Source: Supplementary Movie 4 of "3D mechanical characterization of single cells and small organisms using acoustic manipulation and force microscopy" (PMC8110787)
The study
The authors combine a device that handles small specimens using acoustically excited microbubbles with a micro-force sensor that presses a fine probe into the specimen, and apply it to lily pollen grains and C. elegans.

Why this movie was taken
It documents handling of a whole worm by the device. The specimen is a day-2 adult C. elegans of strain TJ375 (Phsp-16.2::GFP), heat-shocked at 37 °C 12 h beforehand to induce GFP, which is strongly expressed in the intestine, and paralysed with 1 mM levamisole. Several parallel microbubbles, driven by a piezoelectric transducer, are used to trap and orient a worm; they are not labelled in the frames. Single greyscale fluorescence panel (inverted microscope, 20x objective, 480 nm excitation): bright signal is GFP in the intestine; the authors identify dark discs as eggs/embryos. Scale bar 100 µm. 21 frames, described as real time; no clock is printed and the frame interval is not given.

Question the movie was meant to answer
How do the worm's position and orientation behave under acoustic excitation, as judged from its outline and internal fluorescence?

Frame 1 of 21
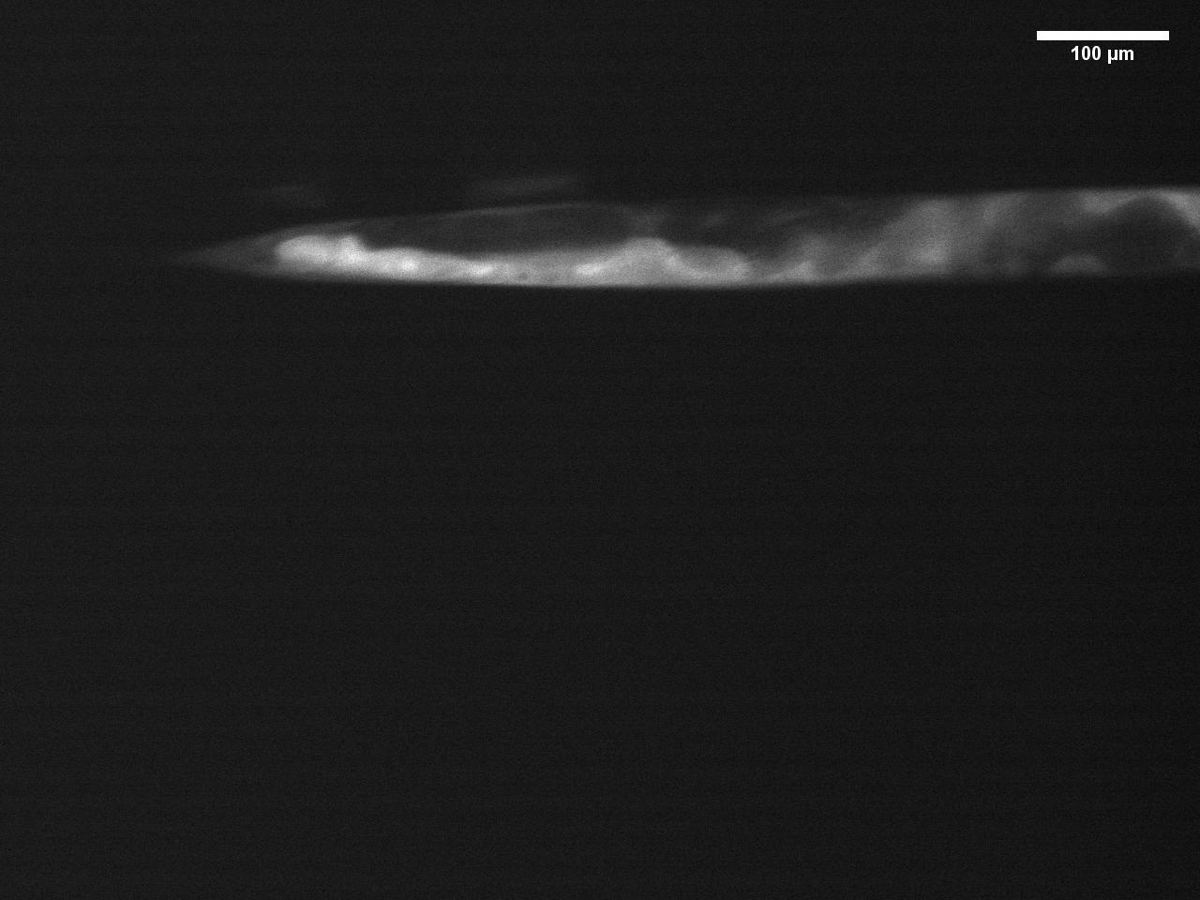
The specimen is an adult hermaphrodite C. elegans, a tube of cuticle and body-wall muscle kept stiff by internal pressure and packed with gut and gonad. Heat shock activates HSF-1, which drives the hsp-16.2 promoter; 12 h later the stable GFP still fills the large intestinal cells, making the gut an internal landmark. Levamisole holds open the acetylcholine receptors on body-wall muscle, locking it in contraction, so the worm should not swim and later movement should be mostly passive. The experiment asks whether forces and streaming around vibrating bubbles can shift the animal or roll it about its long axis. A roll would show as the gut and gonad changing places within a nearly constant outline.

Here the worm lies almost straight, as expected under paralysis, and its middle runs out of view. The visible end is probably the tail: the intestine stops only about 80–90 µm from the fine tip, too short a gap for an adult pharynx. The GFP-filled gut hugs one flank, while a long dark compartment beside it, closed toward mid-body by a faint bridge of tissue, is probably the posterior gonad arm. Further toward the head the gut crosses obliquely to the other flank, where a dark rounded profile fits an egg in the uterus. One frame cannot show whether the sound is on.

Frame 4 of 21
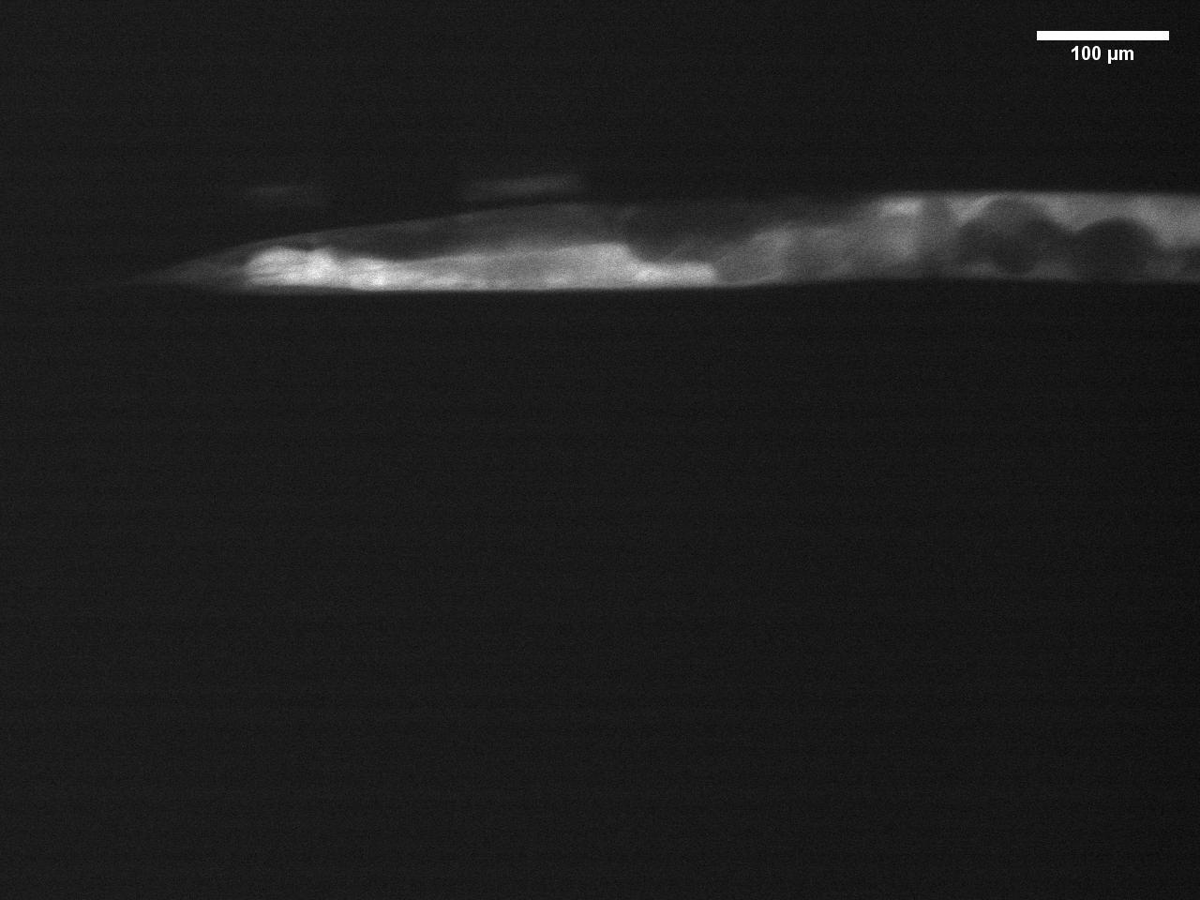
The worm is sliding tail-first along its own axis and has probably begun to roll. The end of the intestine, a step in the gut's edge and the mid-body eggs all advance about 25 µm together, fairly steadily, so the animal moves as one stiff rod. The faint streaks beside it stay put, so the stage did not shift. With no travelling bend, swimming is an unlikely cause; streaming or radiation force from driven bubbles probably carries it, although the sound state is not shown.

The roll shows inside. Most clearly from frame 2 to frame 3, GFP-filled gut spreads across the posterior dark compartment, narrowing it, while at mid-body gut signal now lines the opposite flank and two eggs stand out as round discs, strengthening the uterus reading. The tail tip also sits nearer the gut-side flank, as a slightly curved tail would when turned, though a small tilt of the body could contribute. Organs have not yet changed sides, so this is a partial turn.

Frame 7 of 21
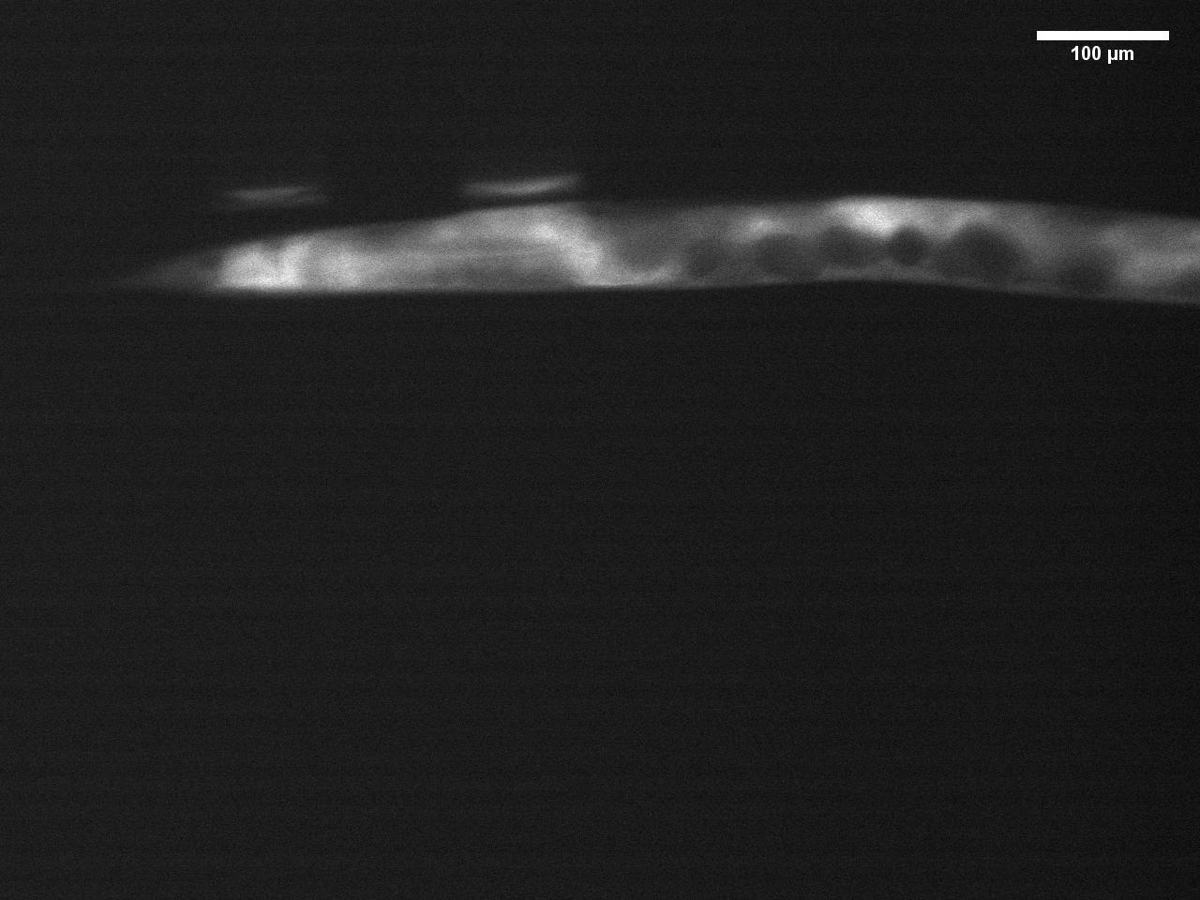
The worm keeps rolling about its long axis as it slides another 20–25 µm tail-first, with little change at first and most of it after frame 5. The posterior gut, which hugged one flank, now spans nearly the whole body width, and the dark compartment beside it, probably the gonad arm, is largely hidden. GFP cannot accumulate or relocate between cells this quickly, so the intestine has turned its broad face to the objective. Faint lengthwise lines within it may mark the gut lumen.

At mid-body, the same turn brings a row of round profiles into view beneath a strip of gut along the opposite flank. The larger discs are probably eggs queued in the uterus; the smaller ones could be oocytes or eggs cut off-centre by focus.

The body also now arches gently. Levamisole-contracted muscle could hold a fixed curve that the roll brings into view, though uneven bubble forces bending the worm could look similar. No wave travels along it, so passive handling still fits best.

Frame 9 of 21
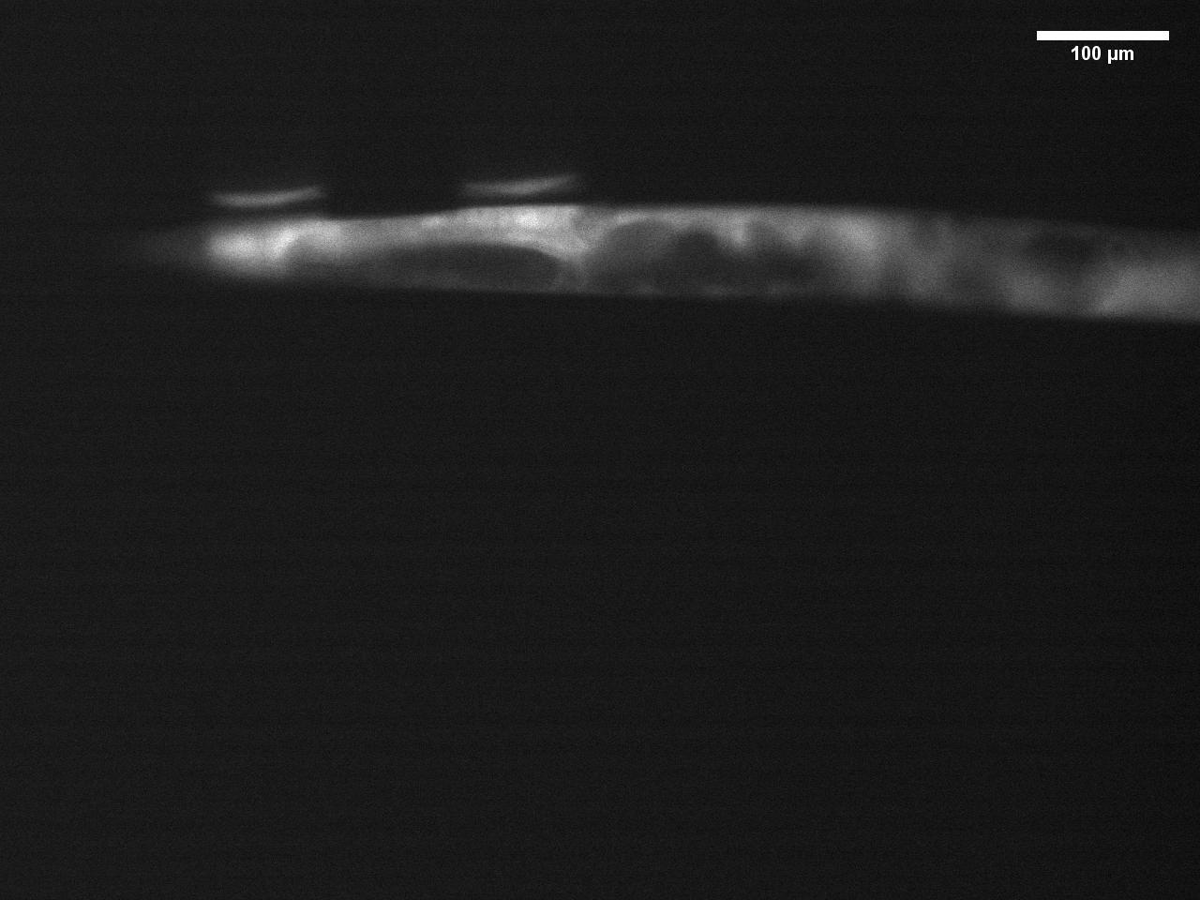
The worm has now rolled far enough for its posterior organs to trade sides, roughly a half-turn since the start. The GFP-filled gut has withdrawn to the flank opposite its starting one, and the dark compartment, probably the gonad arm, has re-emerged on the other. It appears first as a slit in frame 8, then opens to about half the body width in frame 9. Since the gut passed through a full-width view on the way, continued rotation explains this better than rocking back, and gut contraction could not swap the organs.

Tail-first sliding has slowed to about 10 µm over the interval, so turning now dominates.

The arch has flattened in view, the tail tip has moved from one edge toward the midline, and tail and mid-body have blurred, obscuring several of the round profiles. A fixed, levamisole-held curve swinging into the depth axis would do all this, which favours that explanation over bubble forces bending the worm, though straightening with a tilt remains possible.

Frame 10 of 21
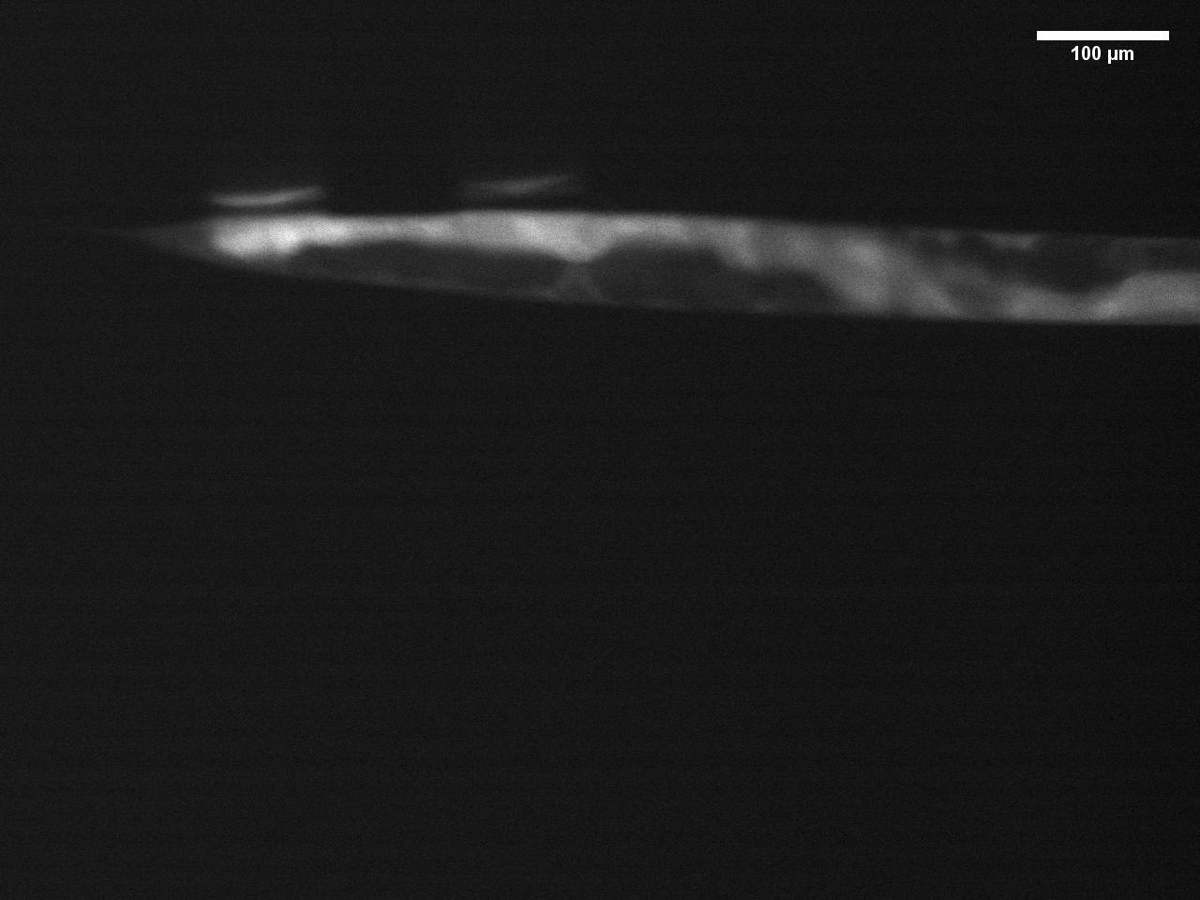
The worm has turned to a mirror image of its starting view, close to half a turn about its long axis, with gut and probable gonad now on swapped flanks. The GFP-filled intestine has narrowed further against its flank, and the dark compartment is broader, with a second one ahead of it across a faint X-shaped bridge, possibly a constriction or a boundary between gonad regions. The same bridge closed the compartment in frame 1. Toward mid-body the gut crosses obliquely to the other flank, where a dark, egg-like profile lies opposite it. In normal hermaphrodites the anterior gonad arm lies on the animal's right and the posterior arm on its left (PMC5104504), so this crossing probably reflects anatomy rather than a twist imposed by the bubbles. It also suggests we are looking from the dorsal or ventral side here, and that the view near frame 7, with eggs on one flank and a strip of gut on the other, was nearer lateral.

The tail has come back into focus, its tip once more at the gut-side flank, as early in the movie but now on the other side. That supports a fixed curve turning with the body. The end of the gut and the bridge barely shift lengthwise, so sliding has nearly stopped and the latest motion is mainly a roll, perhaps with slight tilt.

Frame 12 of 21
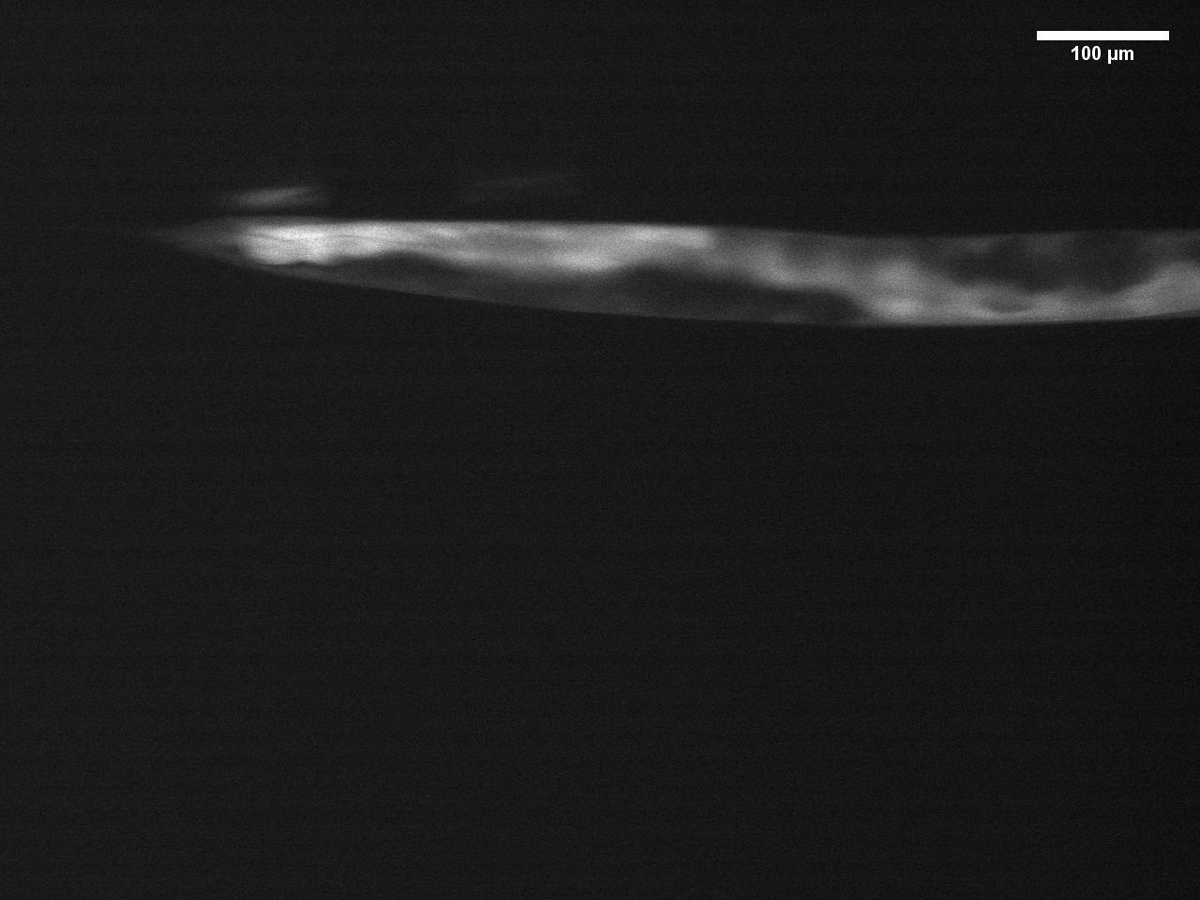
The worm rolls on past the half-turn while its slide reverses, moving about 20 µm headward at a fairly even pace. The end of the intestine, the tail and the mid-body gut crossing shift the same way, so the paralysed animal still seems to be pushed as a rod. A changing local flow or radiation force from the bubbles is a likely cause, though the sound state remains unseen.

The GFP-filled posterior gut broadens again toward the opposite flank and narrows the dark probable gonad compartment. The X-shaped bridge fades in frame 11 and is lost by frame 12, as expected if it rotates behind the gut or out of focus. Fine lengthwise lines, probably the lumen or its folds, reappear in the gut.

The body's gentle bend also returns, but it now bows toward the flank opposite the one it bowed toward in frames 5–9. A worm rolling back would retrace its earlier views with the same bow. Instead, frame 12 looks like a mirror image of frame 4 and unlike frames 7 and 8, so continued rotation in one direction is clearly the better reading, and the bend is a fixed curve carried round with the body.

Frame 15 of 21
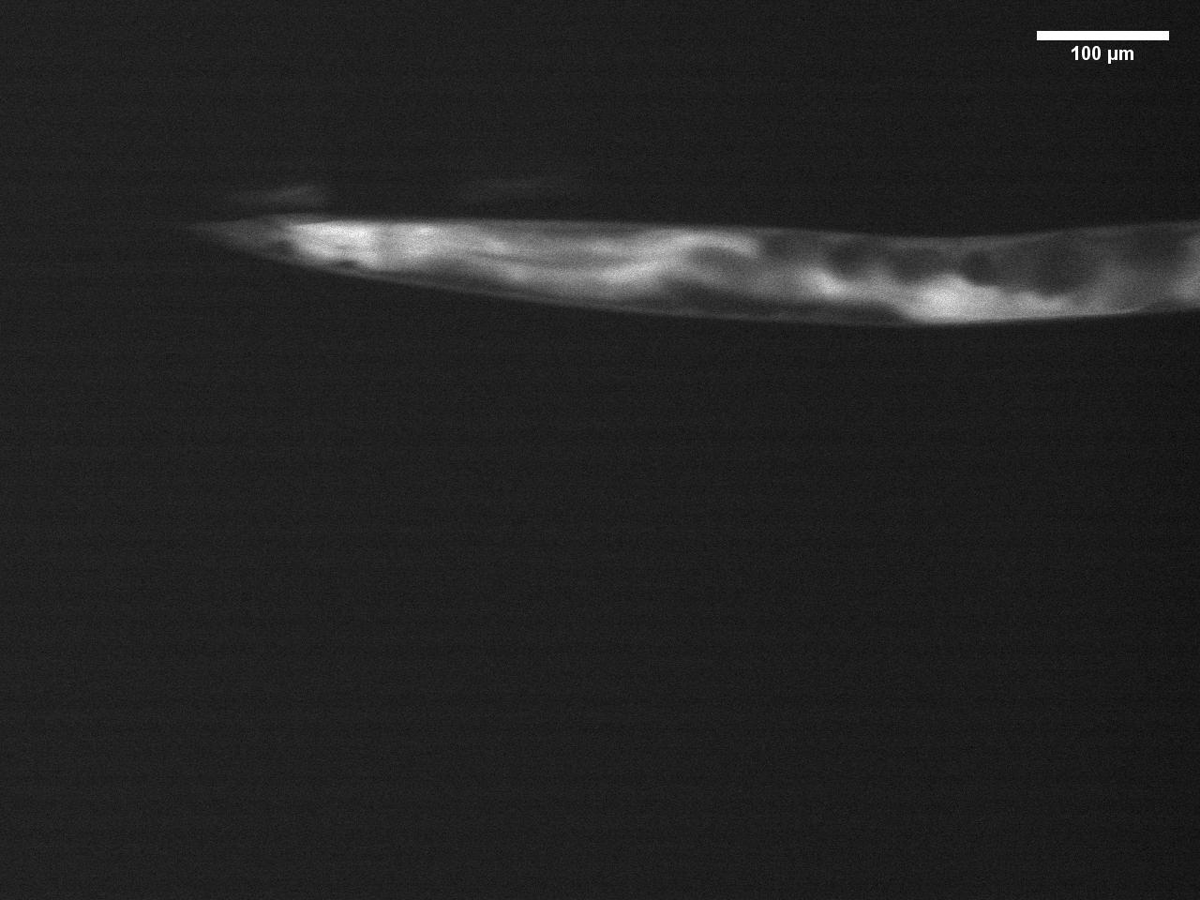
The worm keeps turning while it is carried headward another 35 µm or so, at a fairly even pace. The end of the intestine, the step in its edge and the mid-body gut crossing all move together past stationary streaks, so this remains passive transport of a stiff rod, and the reversal is sustained.

The posterior GFP-filled gut gradually spreads across the body, squeezing the probable gonad compartment to a thin strip as the gut turns its broad face to the objective. A sinuous dark line, probably the lumen, is clearest in frames 13 and 14, then fades as the plane through the gut changes. The gut looks crisper than in its first broad view around frames 6 and 7, which suggests that its opposite face now lies nearer the focal plane.

At mid-body several round dark profiles, probably eggs in the uterus, sharpen along one flank with gut along the other. That arrangement mirrors frames 6 and 7, where the gut strip lay on the opposite flank, and a rolling-back worm would have repeated it unmirrored. The mid-body bend also deepens to about 17 µm, as large as in frame 7 but bowed the other way. In both views it bows toward the mid-body gut and away from the eggs, so the curve belongs to the body and turns with it.

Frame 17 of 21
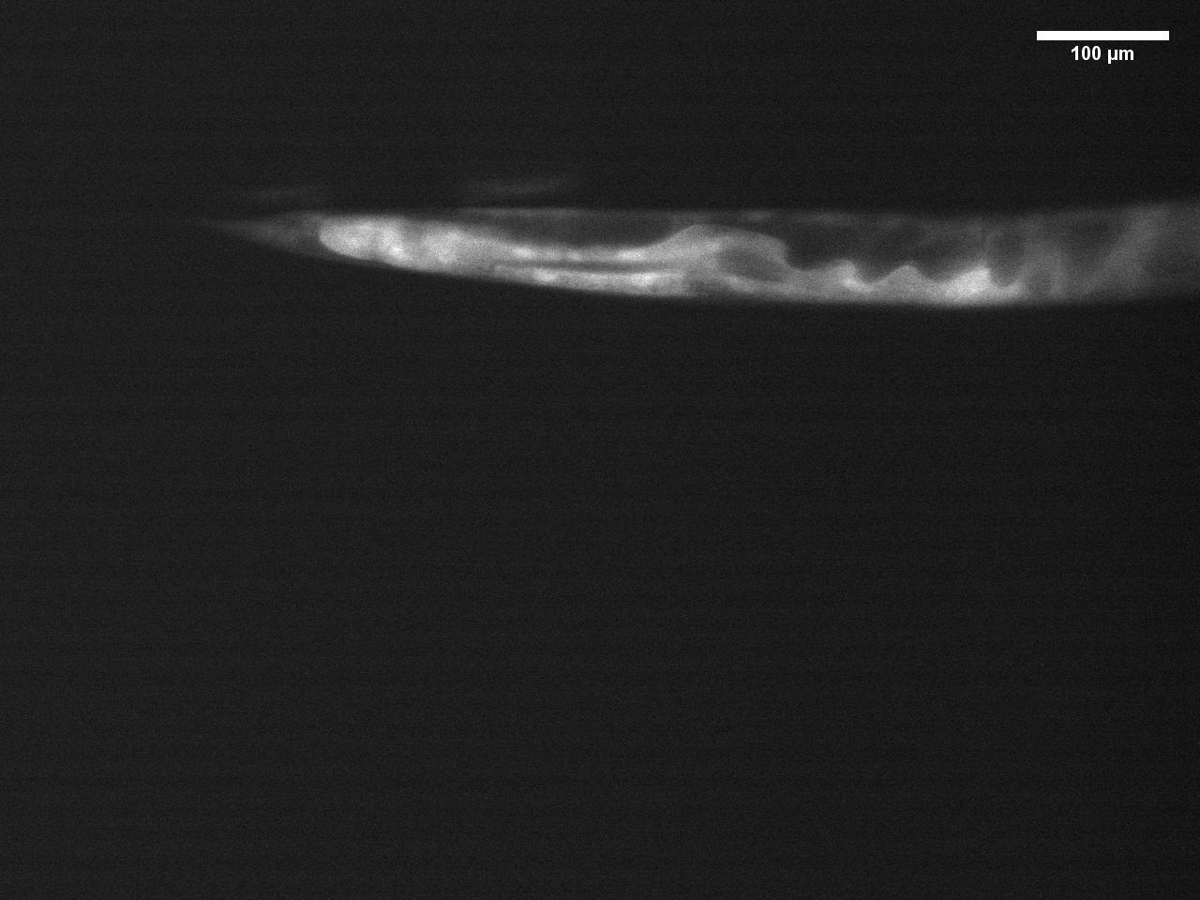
The worm has rolled far enough for its posterior organs to return toward their starting sides. The GFP-filled gut retreats from its broad, full-width view to its original flank. The probable gonad compartment reopens along the other, mostly between frames 16 and 17. Frames 16 and 17 look like mirror images of frames 7 and 8, so the worm is passing through the second half of a turn in the same order as the first, which rolling back would not produce.

The sharper view shows the gut as two GFP-rich bands around a dark line, probably the lumen between the paired intestinal cells. At mid-body the scalloped edge of the gut becomes sharply defined, with dark, rounded profiles in its hollows. These are probably eggs, whose stiff shells press into the softer intestine; the turn reveals this packing rather than creating it.

The mid-body bend has only just begun to ease from its maximum, while the body drifts another 20–25 µm headward at a fairly steady pace.

